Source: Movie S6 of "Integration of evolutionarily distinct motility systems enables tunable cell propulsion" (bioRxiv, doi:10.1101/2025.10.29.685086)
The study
M. xanthus has two motors for moving on surfaces: A-motility (gliding, Agl-Glt complexes) and S-motility (twitching, type IV pili that extend and retract). The authors image and track single cells to ask how the two are used within individual cells.

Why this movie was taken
To look at both systems in a chitosan-coated microfluidic chamber with 0.9 mM CaCl₂. Cells are A⁺S⁺ (both systems genetically intact). Rows A, B and C are separate representative examples. Left: AglZ-YFP, a cytoplasmic component of the A-motility machinery, in TIRF (488 nm), which shows signal close to the surface. Right: PilA D71C, the major pilin, labelled with Atto 565, in HILO (561 nm), which detects pili within about 1 µm of the surface. Stated interval 5 s; 199 frames. Printed clocks run 0 to 990 s in A and C, but 0 to 792 s in B, which suggests 4 s per frame there. No scale bar is visible.

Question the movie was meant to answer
On chitosan, what signal does each marker give in individual cells, where and when, and how do the cells move meanwhile?

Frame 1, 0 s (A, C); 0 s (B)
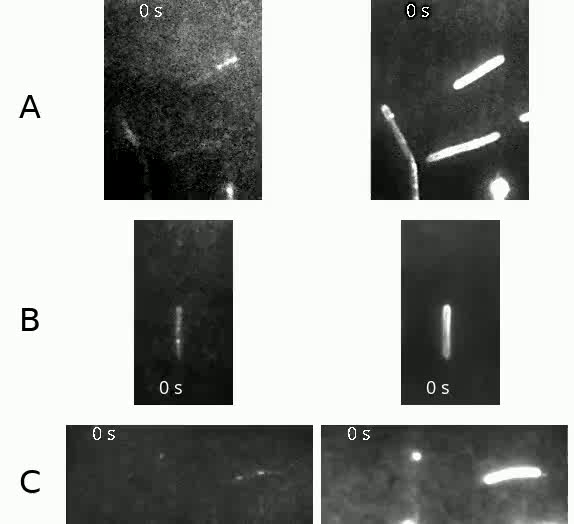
Myxococcus xanthus, a rod-shaped bacterium, carries two engines that could move the same cell. From other work, Agl-Glt gliding complexes assemble at the leading pole, adhere to the substrate through the envelope and stay fixed to it as the cell advances, so AglZ foci mark probable adhesion sites. Type IV pili extend from the leading pole, attach and retract, pulling the cell forward; their PilA subunits come from, and return to, an inner-membrane pool. The movie tests whether individual A⁺S⁺ cells on chitosan show one machinery, both or neither, and how this relates to movement.

At the start, AglZ differs from cell to cell. One cell in A concentrates it over one end, while its neighbour with equally strong PilA label has almost none at the surface, through lack of assembly or poor contact. The B cell has several foci along its length, and the C cell a few, consistent with gliding complexes already engaged. PilA fills or outlines the cell bodies, which probably reports the membrane reservoir rather than pili. No long pilus is clear; a faint projection from one pole in C could be a short one. Direction, speed and whether the foci are anchored cannot yet be judged.

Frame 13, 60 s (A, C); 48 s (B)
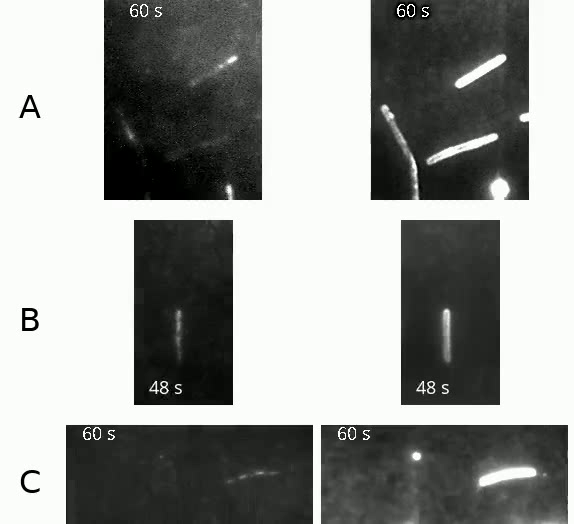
The B and C cells are now gliding slowly, each advancing along its long axis by roughly a tenth of its length while keeping several AglZ foci and showing no visible pilus. This fits Agl-Glt complexes driving the movement, although a pilus too short or too dim to detect is not excluded. In C, one mid-cell focus stays at about the same place on the surface as the body slides past it, as expected for an anchored adhesion; the dimmer foci change too much to follow. B does the same over several foci behind its front half, so its shift is real movement rather than drift of the stage.

The faint PilA spot beside the C cell also stays put, and a gap opens as the cell moves away. The short-pilus reading therefore looks wrong: the spot is behind the cell and is probably material stuck to the chitosan.

In A, the upper cell concentrates AglZ more tightly at one pole but shifts barely at all toward it, so polar AglZ alone does not guarantee fast gliding. Its lower neighbour, with only faint, diffuse AglZ, also shifts slightly; what moves it is unclear.

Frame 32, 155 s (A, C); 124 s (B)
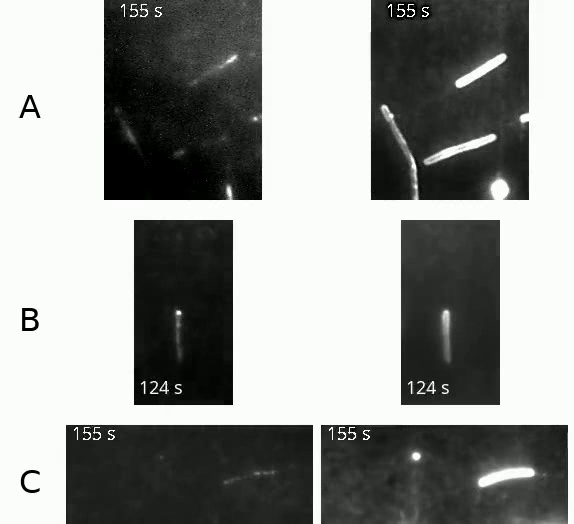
The cells have mostly stalled, although AglZ at the surface keeps redistributing. Gliding complexes therefore seem to assemble and disperse without producing much displacement. The B cell, which had been advancing, shifts only a few percent of its length while AglZ gathers into one bright focus at one pole, clearest in the last 10 to 20 s. PilA also becomes relatively brighter toward that end and fades toward the other, so the pole may be lying closer to the glass, adding to any true recruitment of AglZ.

In A, the lower cell now gathers AglZ into a patch about a quarter of the way from the end toward which it creeps slightly. It has probably begun assembling a complex, but too little movement follows to test anchoring. Its upper neighbour stays put as its polar AglZ spreads out and dims. The C cell keeps its foci yet barely moves.

No cell shows a pilus, and PilA still marks the cell bodies.

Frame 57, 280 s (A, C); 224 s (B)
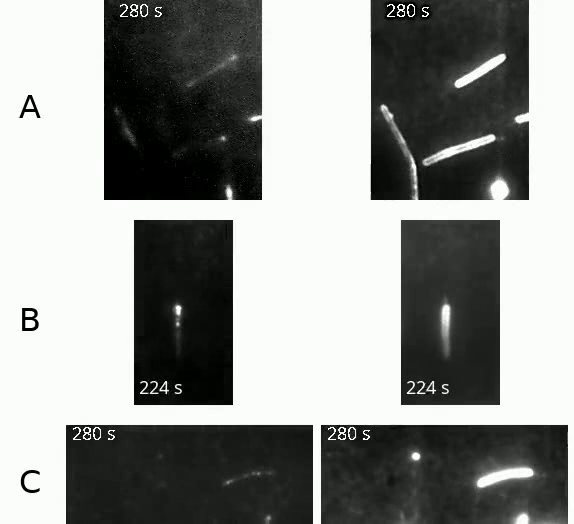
The B cell has reversed, moving back by about a tenth of its length toward the pole where AglZ collected, opposite to its first shift. AglZ there splits into several foci, and one behind the tip stays roughly in place as the body advances, as an anchored complex would. A faint PilA projection has stood ahead of this new leading pole since about 160 s, probably a short pilus. The pole closes on the projection's stationary far end, and from about 200 s the cell accelerates several-fold. An attached, retracting pilus could therefore be pulling alongside gliding complexes at the same pole.

In C, a thin PilA projection stands ahead of the leading pole at about 205 to 275 s and then disappears. This probably reports a pilus that retracted, detached or left the illuminated layer; the cell keeps its AglZ foci but barely moves, so this pilus did little effective pulling.

In A, the lower cell loses its AglZ patch and forms a focus at the opposite pole, possibly a polarity switch, but no reversal follows yet. A faint PilA spot just beyond that pole could be a pilus or debris. The upper cell's AglZ keeps fading while it stays put.

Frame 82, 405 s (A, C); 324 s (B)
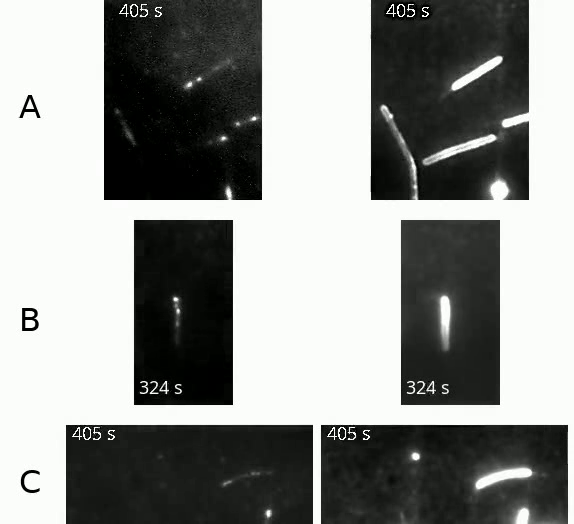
B's fast phase ends with its PilA projection, so a pilus probably helped to pull. The leading pole reaches the projection's far end by about 260 s, and the pace then drops from a peak near 15 to 20% of a cell length per minute to about 5%. Gliding can account for the slower remainder: a new AglZ focus marks the advancing tip, and the one behind it holds its place on the surface from about 256 to 324 s, as an anchored Agl-Glt complex would.

In A, the upper cell switches polarity. Its AglZ dims at the old pole, appears at the opposite one from about 300 s, and becomes two foci as the cell starts moving slowly that way. A faint PilA projection, probably a pilus, extends from the same new pole, so both machines may share it and pulling cannot be excluded.

A third cell glides in from the edge of A, with AglZ at its leading pole and another focus staying roughly fixed behind. The lower cell's AglZ focus brightens without movement, so its suspected reversal remains unproven. The C cell only creeps, with dim foci.

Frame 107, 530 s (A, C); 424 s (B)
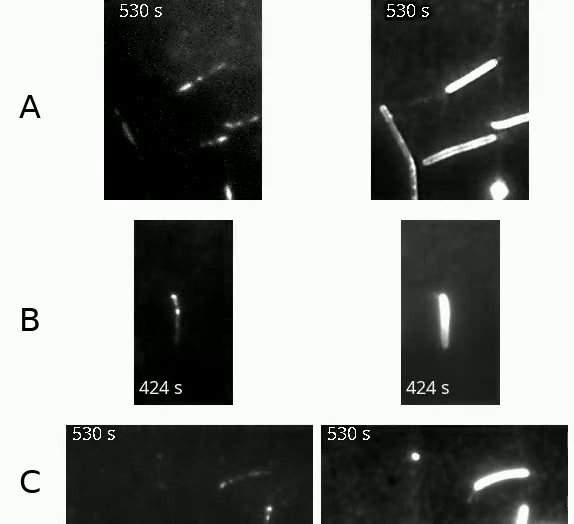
The upper A cell confirms its switch of polarity by advancing about a tenth of its length toward the new pole, with both machines apparently active there. In other work MglA-GTP at the leading pole promotes both (PMC9481161). One AglZ focus travels with the tip, while the one behind holds its place on the surface, as an anchored Agl-Glt complex would. From about 515 s, a faint PilA filament stands out more than half a cell length ahead, with a shorter one at an angle beside it, probably two pili. In the same seconds the cell roughly doubles its pace, from about 4 or 5% to 9% of its length per minute. A pulling pilus would explain this, but so would release of something holding the cell back.

In C, a short pilus-like projection stays at an angle at the leading pole from about 425 s while the cell advances only about 5%. B creeps a similar distance past its still-stationary second focus.

The third A cell moves fastest, sliding alongside its lower neighbour's pole. That neighbour keeps AglZ there, with a faint PilA haze beside it, yet has hardly moved, so assembled AglZ alone still does not guarantee propulsion.

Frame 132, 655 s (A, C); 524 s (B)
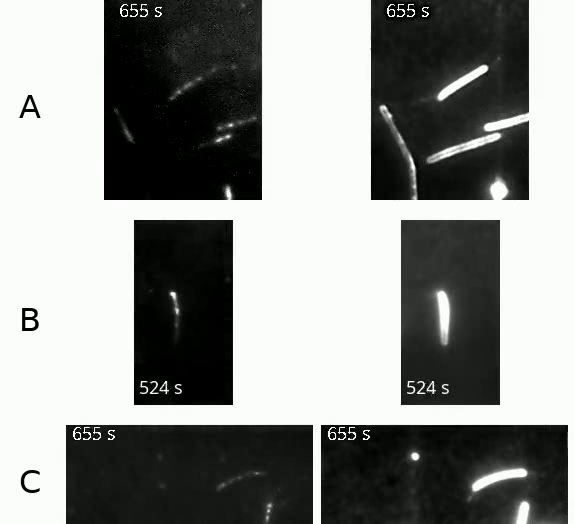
The lower A cell finally moves toward the pole where AglZ had gathered. It starts to creep at about 525 s, soon after the third cell slides against that pole, and picks up from about 610 s, shifting roughly 5% of its length while its focus resolves into two. This confirms the polarity switch; the long delay suggests AglZ assembled well before the complexes produced useful force, although contact could also have triggered or eased the movement.

The upper A cell advances about a fifth of its length, its fastest stretch, as its bright leading AglZ focus gives way to several weaker ones. Its long PilA filament shortens from the cell side while its far end stays roughly in place. The pilus may therefore be attached and retracting slowly under load, with thrust from AglZ complexes along the body. The cell could also be gliding along a passive filament; free pilus retraction is much faster in other work. As the trailing pole moves off, a stationary PilA spot appears where it had lain, so letting go of a sticky site could also have sped the cell up.

B and C creep only about 5% or less. B slides past its still-fixed second AglZ focus without a clear pilus, while C keeps its short projection.

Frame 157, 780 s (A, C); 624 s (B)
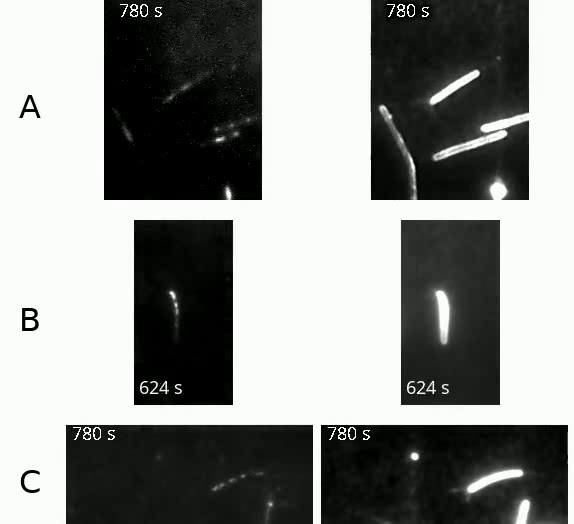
Anchored gliding now accounts well for the lower A cell. It advances about a tenth of its length while its two AglZ foci separate: one travels with the leading pole, and the brighter one behind stays nearly fixed on the surface. The complexes that waited there so long now seem to grip. No pilus is seen, but the third cell lies against that pole and would hide one. That cell slows markedly while keeping its foci.

The upper A cell advances roughly 15%, still at 7 to 9% of its length per minute, with only weak AglZ spread along its front half. The PilA filament ahead of it keeps shortening from the cell side until little is visible, so slow retraction or gliding over it both remain possible. At about 760 s another projection briefly appears at an angle, probably a pilus.

In C, a thin projection stands straight ahead of the leading pole from about 690 s. The cell then speeds up from about 2 to 5% of its length per minute and closes on the projection's stationary far end, advancing nearly a tenth of its length. AglZ forms a row of sharper foci at the same time, so a pulling pilus, gliding or both could drive this. B barely creeps, although AglZ adds a focus behind its tip.

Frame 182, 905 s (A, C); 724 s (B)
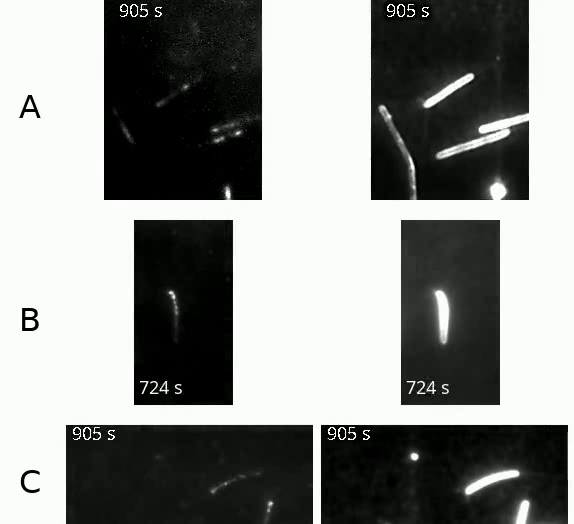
The upper A cell keeps advancing after its long PilA filament is gone, by about an eighth of its length, but its pace falls to about 5% of its length per minute. Gliding can sustain this slower movement, and the filament may have added the difference. AglZ re-forms into a row of foci, and one that has held its place on the surface since about 700 s stands out sharply from about 840 s as the body slides past, as an engaged Agl-Glt complex would. A faint haze at the leading pole could still hide short pili. A very faint strand behind the trailing pole, running toward the stationary spot, may be a pilus or shed material left behind.

The lower A cell advances another 5% or so over its fixed rear AglZ focus, while the leading focus becomes the brighter one. Its neighbour barely creeps.

In C, the leading pole reaches the far end of the PilA projection by about 835 s. The cell adds about 5% of its length, mostly before 870 s, and then nearly stops, its AglZ foci dimmer. Its faster spell therefore ended with the projection, which fits a pilus contribution without proving it. B is nearly stationary despite several foci, so assembled AglZ still does not ensure thrust.

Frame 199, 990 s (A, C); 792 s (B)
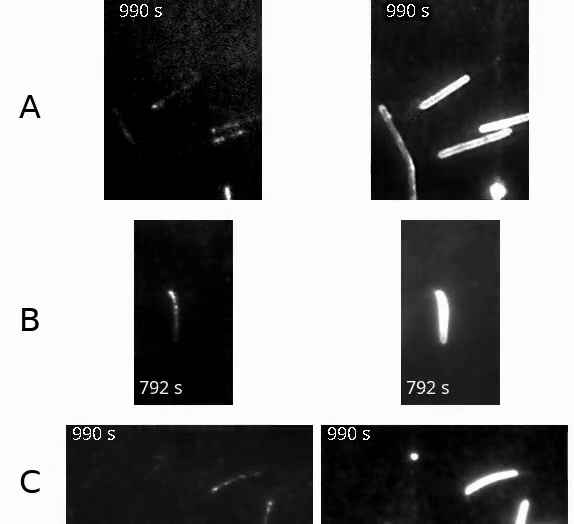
Gliding by Agl-Glt complexes remains the best explanation for the slow movement now, although only two cells still clearly advance. The upper A cell moves another 8% or so of its length while its formerly fixed AglZ focus fades toward the rear and the leading pole becomes brightest, consistent with old adhesions disassembling and new ones forming at the front. A faint PilA haze ahead of that pole late on could be short pili, but is too weak to call. The faint strand behind the cell still points to the stationary spot, so it is probably being left behind rather than pulling.

The lower A cell advances about 3% over its fixed rear AglZ focus without a clear pilus. Its neighbour and B stall despite keeping AglZ foci, and C barely creeps.

Across the movie, slow movement on chitosan coincides with AglZ foci that hold their place on the surface. Faster spells in B, the upper A cell and C came while a PilA projection stood ahead of the leading pole and the cell closed on its stationary far end. The lower A cell also sped up without a visible pilus, so the link is suggestive and both machines probably contribute.

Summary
Myxococcus xanthus cells on chitosan crept, stalled and sometimes reversed, almost always with AglZ at the surface. The followed cells moved less than about one cell length over the movie, mostly at 2 to 5% of a cell length per minute. B first shifted one way past foci that held their place, then stalled. AglZ gathered at its rear pole by 124 s, and the cell reversed toward it, fastest at about 200 to 250 s (B's clock), past a focus that held its place through 424 s.

The upper A cell moved AglZ to its opposite pole from about 300 s, then advanced about two-thirds of its length by 990 s. The lower A cell rebuilt AglZ at its other pole by 280 s but crept only from about 525 s and moved clearly from about 610 s. C crept in one direction throughout. PilA mainly marked cell bodies, while faint polar projections came and went. By 792 s (B's clock) B had stalled despite keeping AglZ foci.

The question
The movie answers partly. AglZ forms polar and distributed foci, several of which stay fixed while cells slide past (B, 256–424 s; lower A cell, 780–990 s; upper A cell, about 700–905 s). Probable pili appear at leading poles with AglZ (B, 160–250 s; upper A cell, 405–780 s; C, 205–275 s and 690–835 s). Cells therefore probably deploy both machines at one pole. Slow movement continues without visible pili, which favors gliding as the baseline. Three faster spells came while a projection stood ahead and the pole closed on its fixed far end, which suggests pili can add pull. C's first projection brought no speed-up, and the lower A cell sped up without a visible pilus. AglZ foci also persist in stalled cells. Bright cell bodies may hide short pili, no motor is disabled and few cells are shown, so the pilus share remains open.

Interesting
1. AglZ relocates before movement, with unequal delays: roughly 100 s or less in the upper A cell, about 250 s to the first creep and over 300 s to clear movement in the lower. Adhesion or force may be a separate step from assembly, or the cell may have been stuck until the third cell touched it. Timing is fairly certain, cause is not. Test: track AglZ with a polarity marker such as MglA and an adhesion readout.

2. The upper A cell's long PilA filament appeared at about 515 s as its pace doubled, to about 9% of its length per minute, and shortened from the cell side until about 780 s; the pace then fell to 5%. B and C sped up and slowed in the same way. An attached pilus could be retracting slowly under load, or the cell could be gliding over a passive one. The speed change is fairly certain, the cause is not. Test: repeat in pilT (no retraction) and gliding-deficient mutants.

3. A stationary PilA spot appears as that cell's trailing pole moves off at about 540 s, and a faint strand joins them late on (seen 905–990 s). It may be shed pili or membrane, and releasing a sticky site there could itself explain the doubled pace. Confidence is low. Test: add a membrane dye and compare with pilA mutants.

